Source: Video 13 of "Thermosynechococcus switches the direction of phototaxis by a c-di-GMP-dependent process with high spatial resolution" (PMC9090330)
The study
The authors film live cells of this rod-shaped, heat-loving bacterium on glass at its growth temperature, shine light of chosen colours from the side, and examine how single cells move over the surface in response.

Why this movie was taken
It is a close view of a single wild-type cell at 45°C. Green and blue light are applied together from the right side of the movie. There is no fluorescent marker: the cell appears as a dark rod on a grey background, imaged in transmitted near-infrared light (about 850 nm), with the coloured light filtered out of the image. Single panel. Images were taken at 1-s intervals; the printed clock runs from 00:00 to 00:29, read here as minutes:seconds. No scale bar is visible; the caption gives the area as 171 × 44 µm, which does not match the shape of this frame, so the scale is uncertain.

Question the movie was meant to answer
Does the cell move under this light, in which direction, and how is its long axis oriented relative to the light axis and its path?

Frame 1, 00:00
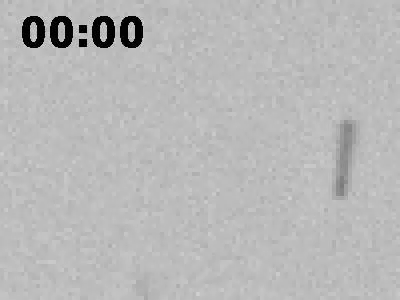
A single *Thermosynechococcus vulcanus* cell lies on the glass, ready to show how a rod without flagella turns the direction of light into movement. In other work, cyanobacteria of this kind crawl by twitching: type IV pili extend, stick to the surface and are pulled back by ATP-driven motors, dragging the cell. This species carries pili at both poles, so its path depends on which pili pull and where they attach. Its cyanobacteriochrome photoreceptors (SesA, SesB and SesC) sense blue and green light and set the level of the second messenger c-di-GMP, with blue favouring synthesis and green favouring breakdown. Light direction could be read within one cell if the body focuses light onto its far side, as shown in spherical *Synechocystis*.

Here green and blue light arrive together from the right, testing whether the cell goes toward or away from the source, and pole-first or broadside. The near-infrared contrast comes from the cell body; the pili are too thin to see.

At the start the straight rod lies almost crosswise to the light, slightly tilted, so one long flank faces the source and both poles are roughly equally exposed. It shows no obvious division constriction. One frame cannot tell whether it is already moving.

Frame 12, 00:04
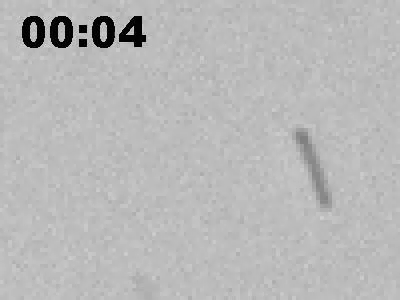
The cell is now moving, and by 00:04 its midpoint has shifted a little under half a cell length away from the light. It does not run pole-first along the light axis; its body stays largely crosswise and its two poles take uneven steps. First the pole farther from the source swings away from it, while its partner shifts slightly toward the light. By 00:02 the far pole has swung back, leaving the midpoint slightly nearer the source than at the start. Then the opposite pole, initially nearer the light, sweeps about 0.7 of a cell length away over two seconds while its partner follows more slowly, so the tilt reverses.

This fits pili at both poles pulling with changing strength: a stronger pull at one pole pivots the rod, while pulls at both carry it sideways. The early back-and-forth could equally be a loosely held pole swinging passively. A faint object nearby stays in place, so the whole view has probably not shifted, but if that object is stuck to the glass it says nothing about flow of the liquid. Avoidance of the light is still provisional after four seconds.

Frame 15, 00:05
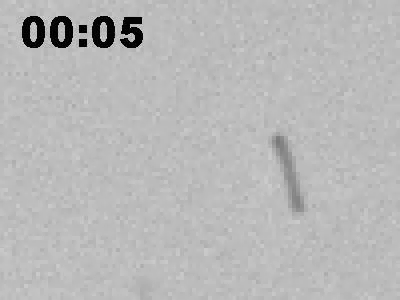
The cell now moves broadside away from the light, with both poles advancing together instead of taking turns. In this one second its midpoint travels about a third of a cell length, close to what it gained over the previous four seconds. The pole nearer the source covers slightly more ground than its partner, so the rod turns a few degrees closer to square with the light axis.

Matched steps at the two ends suggest that pili at both poles are attached on the side away from the source and retracting at the same time. With little of the pull spent on pivoting, more of it becomes net travel. A single pilus at one pole would be expected to swing the rod much more. Release of a previously stuck pole could also explain a sudden jump, and one image per second cannot separate the two. The faint neighbouring object does not travel with the cell, so the step is not a shift of the view; a push by flow remains possible if that object is fixed to the glass.

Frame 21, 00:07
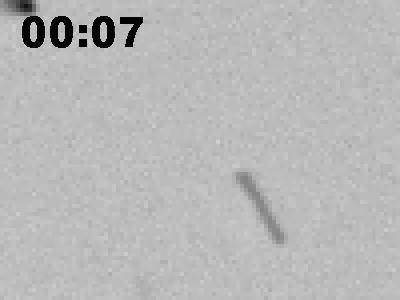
The cell keeps retreating from the light, but it shows that its steps are not all aimed the same way. In the first second it slides about a quarter of a cell length crosswise to the light, roughly along its own body with the pole nearer the source in front, and gains little distance from the source. In the next second it moves almost purely broadside, by more than a third of a length, diagonally away. The pole farther from the source advances more in both steps, so the body tilts from about 16° to 30° off square.

The lengthwise slide probably reflects pili at the leading pole pulling nearly in line with the body; the broadside step suggests both poles pulling on the side away from the source, the far one harder. Direction sensing may therefore bias many imperfect pulls rather than steer each one.

A second, much darker object appears at the field edge at 00:07, well over twice as dark as our cell. It may be another cell seen partly end-on, with more of its length absorbing or scattering the light.

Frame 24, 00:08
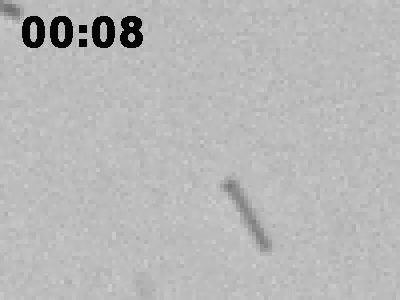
The cell makes another broadside step away from the light, this time without turning: both poles move about a fifth of a body length together, and the tilt stays near 30° off square. Equal steps suggest that pili at the two poles are pulling about equally on the side away from the source. The step is roughly half the last one, perhaps because fewer pili are engaged or their pull lasted only part of the second.

The path again lies almost perpendicular to the body, so with the rod tilted it runs about 30° off the light axis. Body orientation may therefore help set the exact heading, with light selecting which flank leads.

The dark object at the field edge, possibly another cell, shifts its visible end a similar distance roughly the same way and loses about half its darkness. It could be tipping down, so that part of the shift is rotation, or responding to the same light. Shared movement also keeps local flow possible; the nearly stationary faint object rules out only a shift of the view.

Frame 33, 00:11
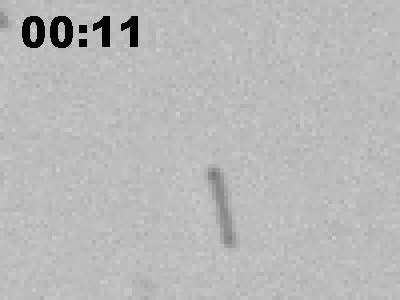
The cell keeps backing away from the light, but now with a reversal on the way. By 00:09 it makes another broadside step away, under a fifth of a length. By 00:10 it slips backward, mostly crosswise to the light, as the pole farther from the source swings back toward it and the tilt drops to about 21° off square. By 00:11 it jumps about 0.3 of a length away, the nearer pole covering more ground, so the tilt falls further, to about 12°. Net retreat is about a third of a length.

The slip may be release of stretched pili or a brief pull from the source-facing side; the jump suggests pili at both poles regained the pull, the nearer one harder. Light thus seems to bias pulling rather than forbid wrong-way steps.

My suggestion that body tilt sets heading is weakened: the last step ran obliquely to the body. An object reappears at the field edge; if it is the same one, it moved inward as this cell moved away, making shared flow less likely.

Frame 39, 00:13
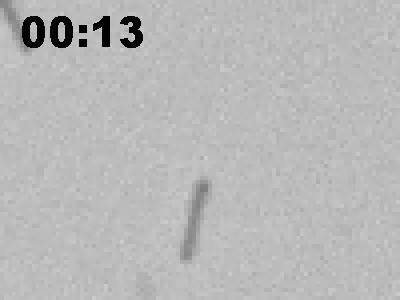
The cell retreats about another third of a body length, driven mostly by one pole. The pole that was nearer the source sweeps over half a length away from it, while its partner gains little. In the first second the cell also slides along its body, led by the sweeping pole, and comes square to the light. In the next the same pole goes about a third of a length farther, tipping the rod roughly 12° the other way.

This fits pili at the sweeping pole retracting while the partner stays more firmly held or pulls weakly. The overshoot past square argues against active alignment; the crosswise posture more probably results from the poles alternating over time.

The object at the field edge is rod-shaped, so probably another cell. Its visible end shifts crosswise with our cell at first, then swings toward the source as ours retreats. That makes uniform flow a poor explanation for the retreat, and suggests individual cells can make steps against the bias.

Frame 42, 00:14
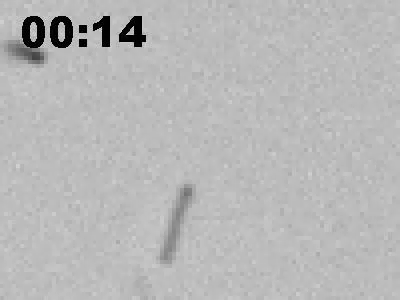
The cell keeps up its retreat, and both poles now share the work: its midpoint moves about a quarter of a body length away from the light in one second. The pole that swept ahead in the previous seconds still leads slightly, by about 0.28 of a length against 0.21 for its partner, so the tilt grows from about 12° to 17° off square. The partner that lagged before has therefore probably been released or pulled harder. A small slide along the body toward the leading pole suggests its pili pull obliquely. The growing tilt further weakens any idea that the cell corrects itself to square.

The neighbouring cell swings steeply the other way, turning nearly in line with the light as its visible end moves toward the source. It looks short, dark and blurred at one end, so it may be partly lifted off the glass and pivoting on an attached pole. Such different simultaneous movements again argue against uniform flow.

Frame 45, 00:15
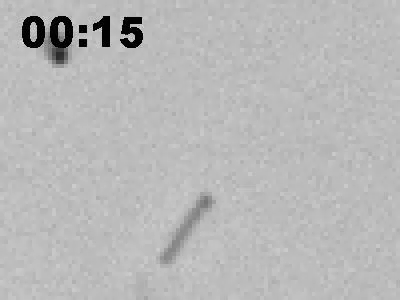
The cell briefly loses ground because one pole lets go or pulls the wrong way while the other holds. The pole farther from the source stays almost fixed. Its partner swings about a quarter of a body length back toward the light, along the arc expected for a rod hinged at the still pole. The tilt doubles from about 17° to 35° off square, and the midpoint slips about 0.12 of a length toward the source.

The still pole is probably anchored by attached pili. The swinging one may have been pulled by pili on its source-facing side, or swung passively after losing its grip. An anchored partner would limit the cost of such a misstep.

The neighbour's visible end also moves toward the source, and that cell now looks short and very dark, probably standing partly on end, though the clock hides some of it. Because both cells' ends moved the same way, a brief flow pushing loose ends cannot be excluded here.

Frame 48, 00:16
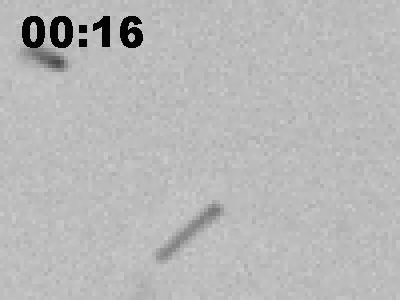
The cell makes almost no progress this second because its poles move in opposite directions, spending the motion on turning. The pole nearer the source swings about another 0.18 of a length toward the light, while the farther pole, nearly still before, moves about 0.08 of a length, partly away from the light. The midpoint barely shifts and the tilt grows from about 35° to 50° off square, so the rod is now slightly closer to lying along the light axis than across it.

The pivot has moved inward from the far pole, so that pole is probably less firmly anchored. It may be pulling away from the source while its partner is pulled the wrong way or swings loosely. Uniform flow toward the source would not by itself move the far pole the other way, so the flow I allowed last time is less likely.

The neighbour looks longer and less dark, consistent with a partly upright cell tipping toward the glass; its blurred end suggests it is not yet flat.

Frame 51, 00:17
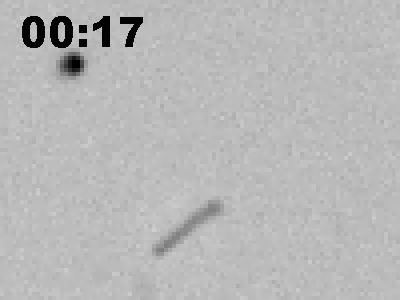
The cell nearly pauses. The pole nearer the source stops swinging toward the light, and its partner shifts only about a tenth of a body length, mostly crosswise. The midpoint gains just a few hundredths of a length away from the source, and the tilt edges from about 50° to 52-53° off square. Pili at the nearer pole have probably reattached, or opposing pulls now balance; a still pole cannot distinguish these. The slight lag looks like a gap between productive pulls, and the rod shows no return toward square.

The neighbour has become a compact, very dark, round spot, the view expected of a rod standing on one pole, with near-infrared light crossing its whole length. It had looked lower and longer one second ago, so it has rocked back up. A companion movie of a cell described as standing on one pole shows the same round spot, about three times as dark as the cell lying flat. In other work, rod-shaped cyanobacteria, like *Pseudomonas*, can walk upright on a single pole (PMC12288463). Probably pili hold one pole here while the other is free, letting a cell pivot out of the surface plane as well as within it.

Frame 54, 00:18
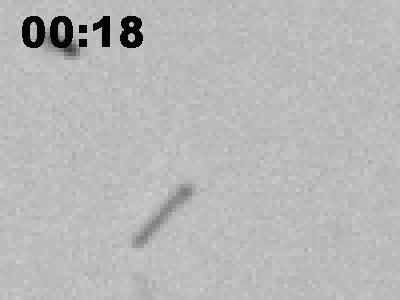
The cell ends its pause with one of its larger steps, as both poles again pull away from the light. Its midpoint moves about 0.37 of a body length in one second, mostly broadside but with a small slide along the body led by the pole farther from the source. The pole nearer the source, which had earlier swung the wrong way, now covers about 0.45 of a length against 0.3 for its partner. The tilt therefore falls from about 52° to 43° off square. Pili at that pole have probably regained a hold on the side away from the light; sudden release from a stuck attachment could add to the jump. Given the earlier overshoots, this partial return need not mean active alignment.

The neighbour loses its compact dark-spot look and becomes fainter and elongated, stretching away from the source. It is probably tipping down from its upright stance, although the clock hides much of it. Both cells shift crosswise the same way, so a small flow contribution remains possible.

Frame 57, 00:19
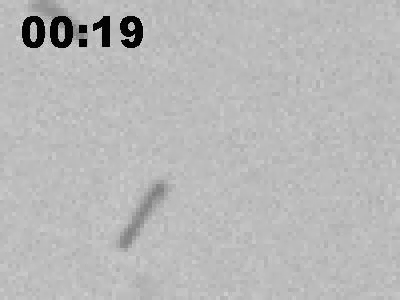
The cell keeps retreating from the light, and this step points almost straight down the light axis. Its midpoint moves about 0.28 of a body length away, with almost no crosswise gain. Both poles contribute, but the one nearer the source again covers more ground, about 0.36 of a length against 0.2, so the tilt falls from about 43° to 34° off square. Pili at the nearer pole have probably kept the hold they seemed to regain in the last second, while the partner pulls less or is held more firmly.

Because the body is still tilted, this path combines a broadside shift with a slide along the body. Heading can therefore follow the light without the rod being square to it, which further weakens my idea that tilt sets the heading.

The neighbour is now an elongated, evenly grey rod, as expected if it has come down nearly flat. Its visible part has shifted mainly crosswise while our cell moved along the light axis, making shared flow a poor explanation for this step.

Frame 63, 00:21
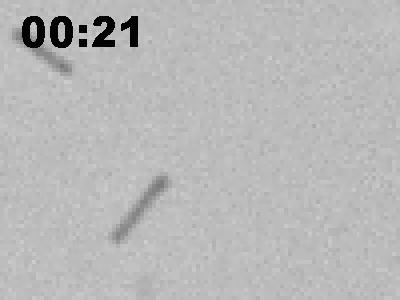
The cell nearly stalls again: it creeps about 0.07 of a body length away from the light in the first second, then gives back roughly half of that. In the second step both poles shift crosswise, but the pole nearer the source also swings about a tenth of a length toward the light while its partner holds its distance. The tilt therefore grows from about 33° to 40° off square. The nearer pole has probably lost the hold that powered the previous two steps, or been pulled from its source-facing side, while the other stays engaged. Productive pulls again come in bursts.

The neighbour is now visible almost end to end, nearly as long as our cell, supporting the view that it came down flat. It makes large, mainly crosswise steps in the opposite sense to our cell's small shift, and its visible end retreats from the light in the second step. Each cell's own pulls, rather than shared flow, best explain this difference.

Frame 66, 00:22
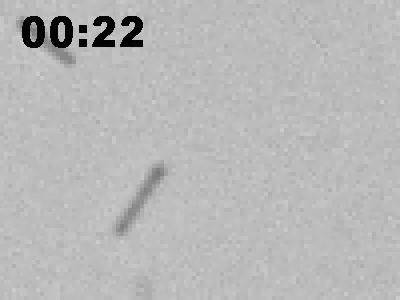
The cell stays stalled in its retreat: its motors, or a passive shift, move it crosswise to the light instead of away from it. Its midpoint travels about 0.12 of a body length crosswise, with almost no change in distance from the source. The pole nearer the source covers about 0.16 of a length, slightly away from the light, while its partner follows by roughly 0.09 and edges toward it. The two poles' small moves along the light axis nearly cancel, turning the rod from about 40° to 33° off square.

Pili at the nearer pole have probably regained some pull, angled across the light axis, without matching help from the other end. That would explain a turn without retreat.

The neighbour's two visible ends shift crosswise in the same sense by a similar distance, and slightly toward the source. Unlike the previous second, shared flow could therefore contribute here. The faint object remains nearly in place, arguing against a shift of the view, though flow would not move it if it is stuck to the glass.

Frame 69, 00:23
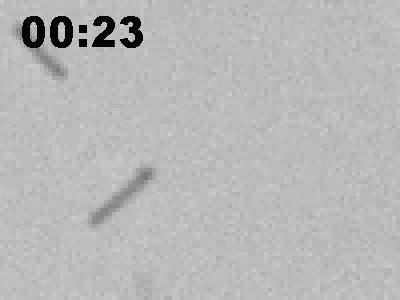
The cell breaks its roughly three-second stall and retreats again, this time powered mainly by the pole farther from the source. Its midpoint moves about a quarter of a body length away from the light with little crosswise gain. The far pole covers over a third of a length, its partner about 0.15, so the tilt grows from about 33° to 48° off square. Pili at the far pole have probably attached on the side away from the source and retracted, while the other pole pulls more weakly or trails under the load.

After 00:17 the nearer pole led the recovery; now its partner does. Either end can therefore supply the dominant pull away from the light, and retreat does not require a fixed leading pole or a square body.

The neighbour also moves slightly away from the light, but its larger crosswise shift is opposite to our cell's. The flow I allowed last time therefore explains this second poorly. One such step does not show that the neighbour avoids the light: it has come inward, toward the source, since it reappeared at the field edge.

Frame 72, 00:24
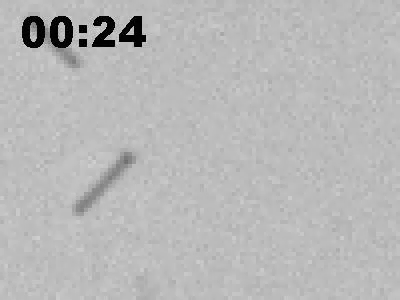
The cell keeps retreating, and the stronger pull has passed back to the pole nearer the source. That pole covers about 0.36 of a body length and its partner about 0.25, both away from the light and crosswise in the same sense, so the tilt eases from about 49° to 43° off square. Pili at both poles are probably attached along the flank facing away from the source and retracting together. The lead has changed ends within a second, which suggests the share of pulling between poles shifts quickly while the direction away from light persists.

The midpoint moves about 0.3 of a length almost broadside, so its path slants some 35° off the light axis. Tilt may still shape the heading when both poles pull together, although earlier oblique steps show it does not fix it.

The neighbour's visible end shares the crosswise shift but moves toward the source. Flow could contribute to the crosswise part, but it explains the retreat poorly.

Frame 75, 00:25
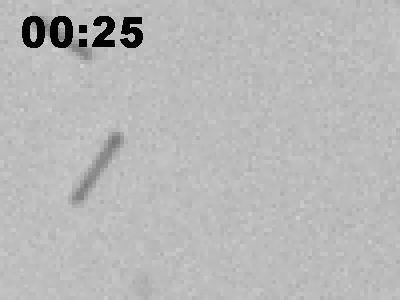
The cell still gains ground from the light, but most of this second's pull is spent moving crosswise and turning. Its midpoint moves about 0.22 of a body length, with less than 0.1 of that directly away from the source. The pole nearer the source covers about 0.3 of a length, away and crosswise. Its partner covers about 0.14, almost purely crosswise, and the tilt falls from about 43° to 33° off square.

Pili at the nearer pole have probably kept their hold but now pull obliquely, adding a slight lengthwise slide to the broadside step, while the farther pole is held or pulls weakly. The path runs roughly 65° off the light axis. It veers to the side a broadside step would take, but well beyond its angle, so tilt predicts the side here and not the exact heading.

The neighbour's visible end again shares the crosswise shift but moves toward the source. Flow could add to the crosswise part, though not readily to both opposite movements along the light axis.

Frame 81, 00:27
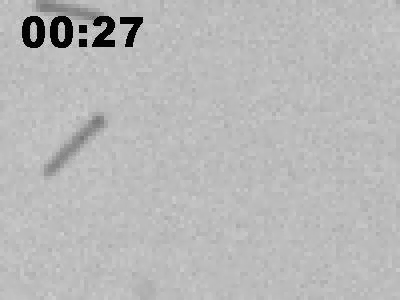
The cell makes two more productive steps, first pulled mainly by the pole farther from the source and then by both poles about equally. By 00:26 the far pole covers about a third of a body length, its partner only 0.1, and the tilt grows from about 34° to 47° off square. By 00:27 each pole gains about 0.2, with little further turning. Pili at the far pole have probably regained a strong hold on the side facing away from the light, with the other pole then matching their pull.

Both steps run almost purely broadside, so the tilted cell travels about 0.4 of a length but retreats only 0.3, with the rest spent crosswise. This supports a limited role for tilt in setting heading, mainly when both poles pull.

The neighbour's source-facing end first edges toward the light, then sweeps nearly half a length crosswise, leaving that rod almost along the light axis. Shared flow could add to the crosswise movement but does not readily explain our cell's retreat.

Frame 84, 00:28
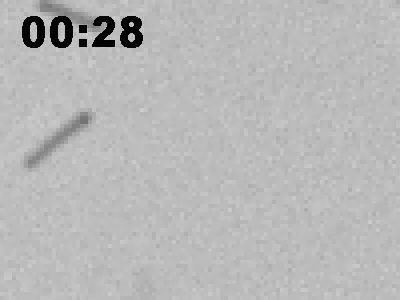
The cell keeps retreating, with both poles pulling away from the light. Its midpoint moves about 0.2 of a body length, nearly all of it straight away from the source. The farther pole leads again, covering about a quarter of a length against 0.18 for its partner, so the tilt grows from about 46° to 51° off square. Pili at both poles are probably still engaged on the side facing away from the light, the far pole's pulling somewhat harder and more in line with the body.

That pull adds a slide along the body, led by the far pole, to the broadside step. The path therefore runs only about 15-20° off the light axis, although the body sits near 50°. It still veers to the side the tilt predicts, but at a much shallower angle, so tilt biases the heading without fixing it, even with both poles pulling.

The neighbour's source-facing end shifts crosswise in the opposite sense to our cell, although the clock partly hides it. Shared flow is therefore a poor explanation here.

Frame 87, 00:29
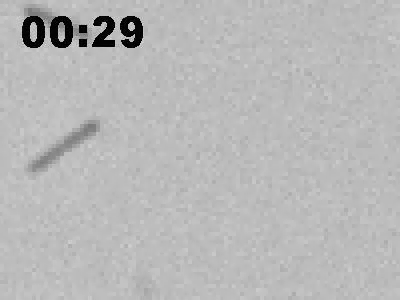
The cell ends the movie with a small wrong-way step, slipping broadside toward its source-facing flank. Its midpoint moves about 0.12 of a body length, partly crosswise and about 0.08 back toward the light. The pole nearer the source moves about twice as far as its partner, so the tilt grows from about 51° to 54-55° off square. The far pole's pili have probably lost tension while keeping some hold; release of stretched pili or a brief pull from the source-facing side would fit equally well.

The neighbour's visible end retreats by under 0.2 of a length while sharing the crosswise shift, so flow could add to that shift but hardly explains the opposite movements along the light axis. That neighbour nevertheless finishes nearer the source than where it reappeared, so it shows no net retreat.

Over 29 s our cell retreats more than three body lengths through uneven, mostly broadside steps, at changing tilt and without a fixed leading pole. This supports a light-biased pull at both poles, but without a dark or single-colour comparison the movie cannot prove that light causes it or show which receptors act.

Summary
The rod crawls without flagella. In other work, type IV pili at the cell poles extend, attach and retract (PMC12288463), while SesA, SesB and SesC set c-di-GMP from blue and green light (PMC5871770). Pili and signalling are invisible here, so the pulling pattern is inferred.

The cell starts nearly square to the light (00:00), swings back and forth, and is clearly retreating by 00:04. It takes broadside steps, slips back at 00:10, and has gained about 1.6 body lengths by 00:11. The pole nearer the source then sweeps ahead, reversing the tilt by 00:13. Between 00:15 and 00:17 the pole then nearer the source swings back toward the light and progress stops. Joint steps at 00:18–00:19 restore the retreat, another stall follows at 00:20–00:22, and retreat resumes from 00:23 with the leading pole changing. A small wrong-way step ends the movie. Net retreat is about 3.5 lengths in 29 s. Bursts, pivots and slips suggest that many imperfect pulls at both poles are biased away from the source.

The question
The movie answers movement and direction clearly for this cell: it moves away from the source, as 00:00, 00:11, 00:23 and 00:29 show. Orientation changes: the body lies mainly crosswise at first (about 12° off square at 00:11), but sits about 33–55° off square from 00:15 onward. Relative to its path it is mostly broadside: about 25 of 29 one-second steps are more sideways than lengthwise, as at 00:05, 00:08 and 00:26–00:27, with lengthwise or oblique exceptions (00:06, 00:19, 00:25). It never travels steadily pole-first. Other work also describes movement across the long axis with pili extended from both poles (PMC12288463).

This movie alone cannot prove that light causes the retreat, and the neighbour, first half-upright and then flat, ends nearer the source. Companion population movies supply the missing comparison: wild-type cells drift toward green light, away after blue is added, and toward it again when blue is removed; the drift away stops when the light is off. Cells lacking the extension motor PilB show no net drift under green light.

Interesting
1. Tilt seems to choose the side toward which the retreat veers. The cell drifts to one side until 00:09; after the tilt reverses by 00:13 it drifts to the other, but only from 00:17. Across the steps that gain clear ground, tilt and sideways movement correlate (r about 0.76 in size, 17 steps), though exact headings scatter and successive steps are not independent. Light may choose the leading flank while posture sets the average heading. Confidence is moderate. Test: track many cells and correlate tilt with the next step.

2. The neighbour is a compact spot nearly three times as dark as a flat cell at 00:17 and a grey, elongated rod by 00:19, so it probably stood on one pole; it was already very dark at 00:07. Confidence is high for standing, lower for pili holding it. Test: focus through upright cells, label pili, and compare pilus mutants.

3. Retreat comes in bursts, and the leading pole can change within a second (00:23–00:24). The poles may pull semi-independently, with stalls when holds fail or oppose. In a companion movie, a crosswise cell moving broadside shows labelled pili at both poles, the longest at first on the leading side. Confidence is moderate; passive release could mimic this. Test: image labelled pili at both poles at higher frame rates, with the light direction switched.

